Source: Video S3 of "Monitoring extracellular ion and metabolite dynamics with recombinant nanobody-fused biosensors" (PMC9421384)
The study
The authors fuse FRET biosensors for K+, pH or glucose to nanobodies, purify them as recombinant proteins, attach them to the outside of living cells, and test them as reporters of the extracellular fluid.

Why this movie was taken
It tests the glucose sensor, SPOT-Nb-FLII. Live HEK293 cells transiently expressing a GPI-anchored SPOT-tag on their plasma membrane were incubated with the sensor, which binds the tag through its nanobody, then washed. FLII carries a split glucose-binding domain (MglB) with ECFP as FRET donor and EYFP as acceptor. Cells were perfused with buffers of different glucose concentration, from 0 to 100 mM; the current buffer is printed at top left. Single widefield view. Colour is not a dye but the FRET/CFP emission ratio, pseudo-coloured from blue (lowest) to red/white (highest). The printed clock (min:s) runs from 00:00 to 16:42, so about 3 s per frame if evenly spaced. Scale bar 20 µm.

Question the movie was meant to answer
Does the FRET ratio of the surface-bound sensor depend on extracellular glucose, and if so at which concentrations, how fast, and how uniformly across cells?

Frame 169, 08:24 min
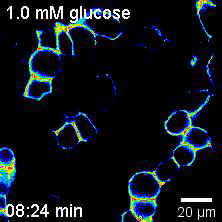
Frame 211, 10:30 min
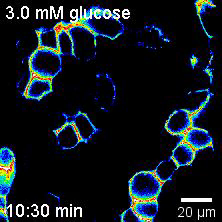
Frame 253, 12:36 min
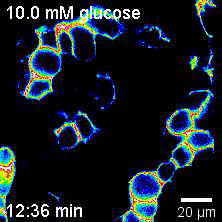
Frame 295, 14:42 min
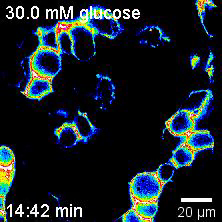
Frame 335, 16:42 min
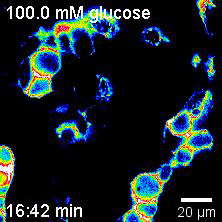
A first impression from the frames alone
High glucose shrinks the cells on the sensor's own exchange lag, so the top of the titration is also a volume challenge. Seen: cell outlines draw in from about 14:00 at 30 mM and much further from 15:42 at 100 mM, in every cluster, with no shared shrinkage at 10 mM. Large cells lose roughly a sixth to a quarter of their outlined area. Established: added solute that is not compensated draws water out of cells. Inference: the surface sensor is outlining an osmotic response. The 30 and 100 mM ratio values therefore mix binding, membrane geometry and focus, so the upper asymptote is uncertain. No volume recovery is visible by the last frame, although about 1 min is too short to judge it.

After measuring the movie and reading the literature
Concentrated sugar buffers shrink the test cells
In one movie, 8 of 9 measured human cells shrank faster as buffers with 30 and then 100 mM sugar reached them, most likely because uncompensated sugar draws out water, yet the published sensor curve looks hardly affected.

The decisive experiments, mannitol at low glucose, glucose at constant osmolarity, and a true volume measurement, are not in the paper, so what follows shows a shrinkage and infers its cause.

Because the sensor marks the plasma membrane, I traced nine outlines in this one movie. At the last frames all nine are smaller than in 10 mM glucose, with a median area of 83% and a range of 62-94%. As the 30 mM buffer arrives shrinkage speeds up in nine of nine cells, clearly in eight; at 100 mM in eight of nine. The same comparison at 1, 3 and 10 mM gives four of nine each time, no better than chance. The median area bends about 11 frames after each of the last two labels, close to the sensor's own 9-14 frame lag. Centroid spacing is stable and edges move inward, so magnification and threshold artefacts fail.

Not everything fits. Cell E does not accelerate at 100 mM, B hardly changes at 30 mM, F and H begin before the 30 mM buffer arrives, and a slow drift already exists at 10 mM.

In the K+ movie, where the Methods keep osmolarity constant, nine traced cells end at 0.96-1.08 and optical flow shows no net shrinkage; the pH movie shows none either. The K+ control is imperfect, since KCl entry could swell cells. No osmotic correction is stated for glucose. From the recipe I estimate that 100 mM glucose adds about a third to osmolarity; a simple osmometer would lose about 12% of its cross-section. Several cells lose about that, three lose far more, so retraction, rounding or a changed optical section must add to it. I put osmosis as the main cause at about 85%.

The claim that the upper asymptote becomes uncertain is not supported by the published data. The example ROI is whole-cell, and the points at 10, 30 and 100 mM lie on the fit and, by eye, within a few per cent of a one-site curve. A small bias remains possible. The pseudo-coloured movie is affected, since fixed pixels lose membrane.

The paper does not report or plot the shrinkage in the text, Figs 1-2 or Fig S4. Sugar-driven shrinkage is well known; the nearest paper opened shows it with sucrose in HeLa cells. What remains is an ordinary effect in an unreported setting, a useful caution for calibrations.

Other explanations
1. Changed focus or optical section (about 5% as sole cause; likely contributor). For: single widefield plane, rounded cells, interiors brighten, very unequal losses. Against: two bends tied to buffer arrival, stable centroid spacing. No z-stack to test it.
2. Slow retraction, phototoxicity or poor health (about 5% as sole cause). For: drift at 3-10 mM, G lost about 10% before 10 mM, F and H start before the 30 mM buffer arrives, speckled remnants. Against: no rate change at 1-10 mM exchanges, clear changes at 30 and 100 mM.
3. Glucose-specific metabolic or signalling effect (about 3%). For: no mannitol control. Against: no rate change at 1-10 mM although the sensor is about 93% saturated by 10 mM; the change scales with added osmoles.
4. Segmentation or brightness artefact (about 1%). Against: ridge tracing and flow agree; brightening would enlarge a thresholded cell; same methods show none in the K+ movie.
5. Flow or stage disturbance at exchange (about 1%). Against: centroids hold and three other exchanges show no consistent change.

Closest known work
PMC8649806 (opened, passages read), nearest: HeLa cells with +100 or +250 mM sucrose shrink, volume changes quoted as 12 and 21% (printed 'decreased to', probably 'by'). Same: acute shrinkage with about 100 mM added sugar, live imaging. Differs: sucrose, HeLa, 3D volume, no surface sensor.
PMC6973338 (opened): HL-60/S4 with +300 mM sucrose shrink to about 61-67% of volume. Differs: suspension cells, larger shock.
PMC4731895 (opened): high glucose as hyperosmotic stimulus with mannitol and L-glucose controls, endothelial cells, 24 h. Differs: expression readouts; no acute volume imaging in the passages read.
PMC6679407 (opened): yeast foci within seconds of hyperosmotic shock; loosely related.
PMC8418531 (abstract only): ratio artefacts at dim cell edges.
Left as new: only that it happens, unreported, inside this glucose-sensor calibration. Nine title/abstract searches found no such report for FLII or a surface glucose sensor, which is weak evidence of absence.

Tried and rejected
First script failed on an import. Tested and rejected: duplicated frames, magnification change, brightness-driven edges, shrinkage common to all sensor movies, and a generic response to every buffer exchange. The fixed-mask colour was rejected as a ratio readout at 30-100 mM because membrane leaves the mask. The local-contrast tracker failed on weak cell K and on one pH-movie cell; those values are unused. Optical flow also reports -4 to -5% at the 1 to 3 and 3 to 10 mM steps, attributed (untested) to rings brightening inward. Colour-map inversion is approximate (median residual 33 RGB levels), so it serves edges and timing, not calibrated ratio. The weakly labelled central cell was seen to contract but not traced. mmc5 and mmc6 (K+ sensors in neurons; digitonin) were not opened.

